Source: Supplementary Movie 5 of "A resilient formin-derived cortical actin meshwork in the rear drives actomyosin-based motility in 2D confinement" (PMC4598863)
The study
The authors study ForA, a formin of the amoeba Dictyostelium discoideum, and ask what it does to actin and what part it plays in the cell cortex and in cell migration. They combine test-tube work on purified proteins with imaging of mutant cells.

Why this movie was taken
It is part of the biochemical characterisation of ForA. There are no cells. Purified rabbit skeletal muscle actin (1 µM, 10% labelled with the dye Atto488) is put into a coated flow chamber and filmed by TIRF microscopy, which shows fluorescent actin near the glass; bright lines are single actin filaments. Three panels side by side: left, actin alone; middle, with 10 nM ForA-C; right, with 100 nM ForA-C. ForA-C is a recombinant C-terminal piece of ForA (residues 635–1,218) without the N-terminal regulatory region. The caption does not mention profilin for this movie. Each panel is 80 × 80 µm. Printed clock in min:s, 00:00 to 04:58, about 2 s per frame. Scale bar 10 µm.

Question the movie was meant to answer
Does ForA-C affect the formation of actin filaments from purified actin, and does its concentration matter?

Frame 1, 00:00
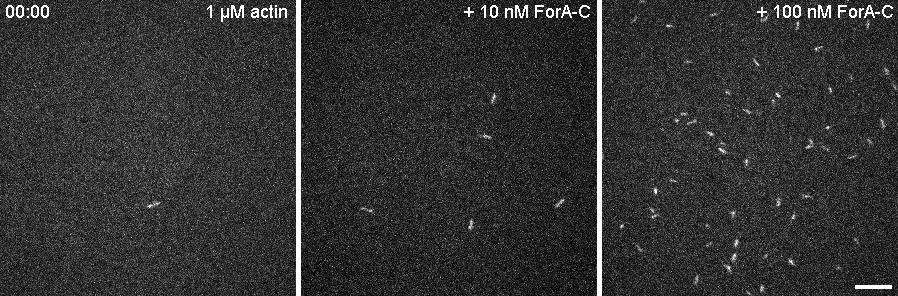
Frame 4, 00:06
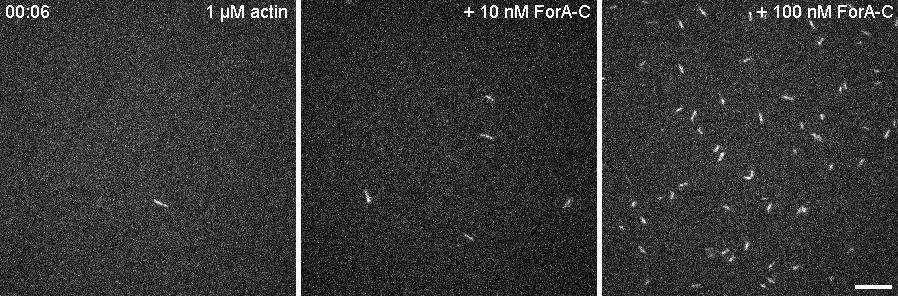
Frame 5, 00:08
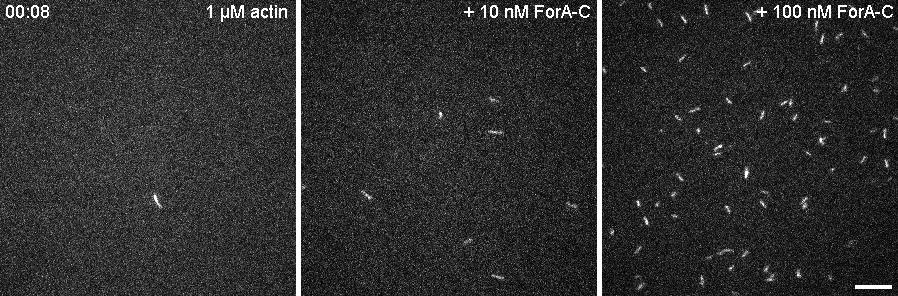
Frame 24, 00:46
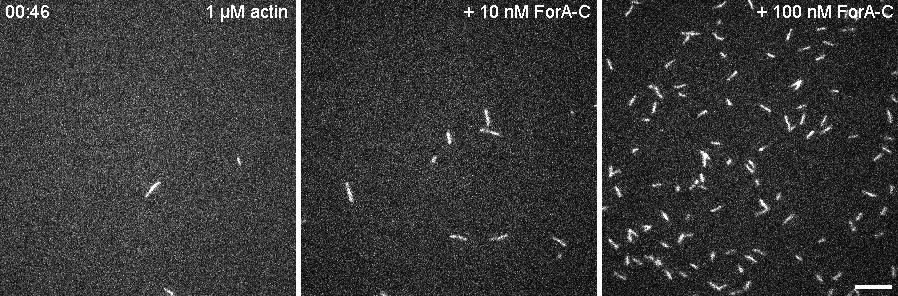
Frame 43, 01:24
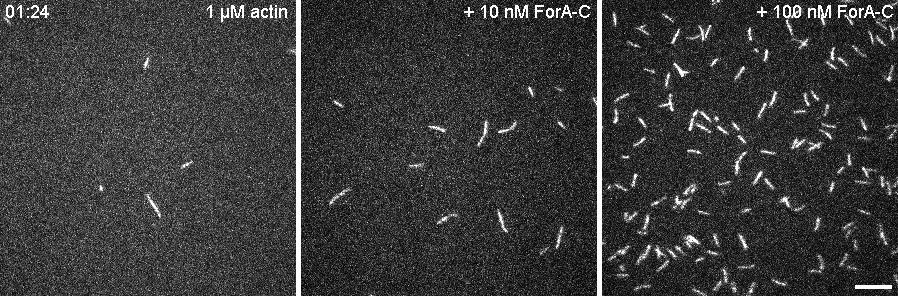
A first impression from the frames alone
Elongation is about half as fast at 100 nM ForA-C as in actin alone or at 10 nM. In the frames, the main control filament gains about 40 nm per second and followed filaments at 10 nM do the same. At 100 nM, followed filaments gain about 20 nm per second; one isolated upright filament goes from about 4 to about 6 µm between 01:34 and 02:50. Extrapolating back, a 2 µm filament at 20 nm per second and a 3 µm control filament at 40 nm per second would both be roughly 75-100 s old at clock zero, so similar age with slower growth is enough to explain the shorter lengths. It is known that formin FH2 domains can slow barbed ends without profilin. Inference: ForA-C partly gates many ends at 100 nM and few at 10 nM, though filaments at 10 nM could also be formin-born and have lost ForA-C. Monomer depletion is less likely, because the slowing is already present in the first 80 s and does not visibly deepen.

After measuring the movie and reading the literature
High formin dose halves actin filament growth rate
Without profilin, actin filaments in 100 nM of the formin piece ForA-C grow about half as fast as filaments alone or with 10 nM, which the source paper already plots in its Figure 2i.

The question was whether the crowded 100 nM ForA-C field has shorter filaments because they grow more slowly, and whether that is news.

What cannot be tested comes first. No formin was labelled, no intermediate dose was filmed and free monomer was not measured, so the mechanism is inference. The only other TIRF movie contains profilin and no 100 nM arm.

The slowing is seen. Tracks slower than 30 nm/s number 51 of 61 at 100 nM, 3 of 37 at 10 nM and 2 of 12 for actin alone; medians are 17, 41 and 39 nm/s. Short spots lower the 100 nM value; tracks longer than 2.5 um give 21, so 'about half' is fair. Two earlier segmentations were inconclusive: the second left 4 tracks at 100 nM and no significant difference. I therefore tested crowding. Overlaying 8 or 12 copies of the 10 nM panel produced false slow tracks, up to 23 of 57 at a loose gate, but medians stayed at 34-39. At matched length 10 nM and 100 nM still differ, 42 (n=7) against 19 (n=32).

The claim holds for the first 80 frames or so: 39 of 41 tracks at 100 nM are slow. Later it is unclear, with 6 of 12. Crowding or selection may explain the late tracks; recovery is untested. Control filaments early are too few (one track) to compare.

The likeliest cause is ordinary. A formin on the growing end alternately opens and closes it, and without profilin growth slows. Reported open fractions run from 0.05 to 0.95; Fhod without profilin shows about 0.5. Rapid capping would look the same at 2 s per frame. Monomer loss is a poor rival: an assumption-laden estimate puts polymer at 5-17% in the first 80 s, and the rate does not decline.

The dose argument is only partly comfortable. At 10 nM nearly all filaments grow normally, as 'few ends gated' predicts. Yet the paper's depolymerization assay gives 4.3 nM affinity, implying about 70% occupancy. I found no discussion of this in the passages read; assay differences may explain it.

The finding itself is published. Figure 2i plots about 14.5, 15.5 and 6.5 subunits/s for 0, 10 and 100 nM without profilin, marked NS and *, and the legend states the reduction. At 2.7 nm per subunit these match my values. The Results text passes over it; the supplement has nothing on it. Confirmed, already published, low interest.

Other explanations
1. Rapid on/off capping instead of steady gating (about 15%): not separable at 2 s per frame; a check raises the same caveat for Fhod.
2. Monomer depletion (about 8%): polymer is estimated at about 5% at 0 s, 11% at 40 s, 17% at 80 s, 28% at 140 s, assuming surface density per 0.2 um holds through the depth. It is an estimate, not a measurement; overlaps and faint filaments are under-counted. Halving growth needs about half the monomer gone, and the rate does not fall with time (13, 17.5, 31).
3. Monomer sequestration by the ForA-C tail (about 4%): 100 nM against 1000 nM actin is too little by stoichiometry (inference).
4. Tracking, crowding or short-spot artefact as the whole effect (about 5%): crowding adds false slow tracks (up to 23 of 57 in the harshest composite) but the median stays at 34 or more; long tracks remain slow.
5. Filaments merely younger (about 3%): slopes differ at matched length.

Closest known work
Nearest: PMC4598863 (source, opened): same result, same conditions, quantified in Fig. 2i. Nothing is left as new in the observation.
PMC10797183 (opened, passages): Drosophila Fhod without profilin slows barbed ends in TIRF, gating about 0.5; same effect, different formin, 0.5 uM actin.
PMC6056239 (opened, passages): gating factors mDia1 about 0.95, Bni1 0.5-0.7, Cdc12 0.05, FMNL3 about 0.4; same mechanism, not ForA.
PMC11773026 (opened, passages): Bni1 processivity; passages read concern profilin conditions.
PMC5969902 (abstract only): profilin lowers mDia1 and mDia2 dissociation.

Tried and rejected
First segmentation: wide kernels, fixed threshold, no usable 100 nM track. Second: mask closing merged filaments, 4 tracks at 100 nM, differences not significant. Third, narrower kernels with a locally relative threshold, kept after the overlay picture and the crowding composites. It was chosen because it separated filaments, and gave 10 nM and control rates consistent with the long tracks of a check. Population slopes do not support the contrast. My first draft leaned on '23 of 24 precise 10 nM tracks'; the wider set is 34 of 37. My first draft also said crowding costs 10-15%; harsher composites show up to 23 of 57 false slow tracks at a loose gate.

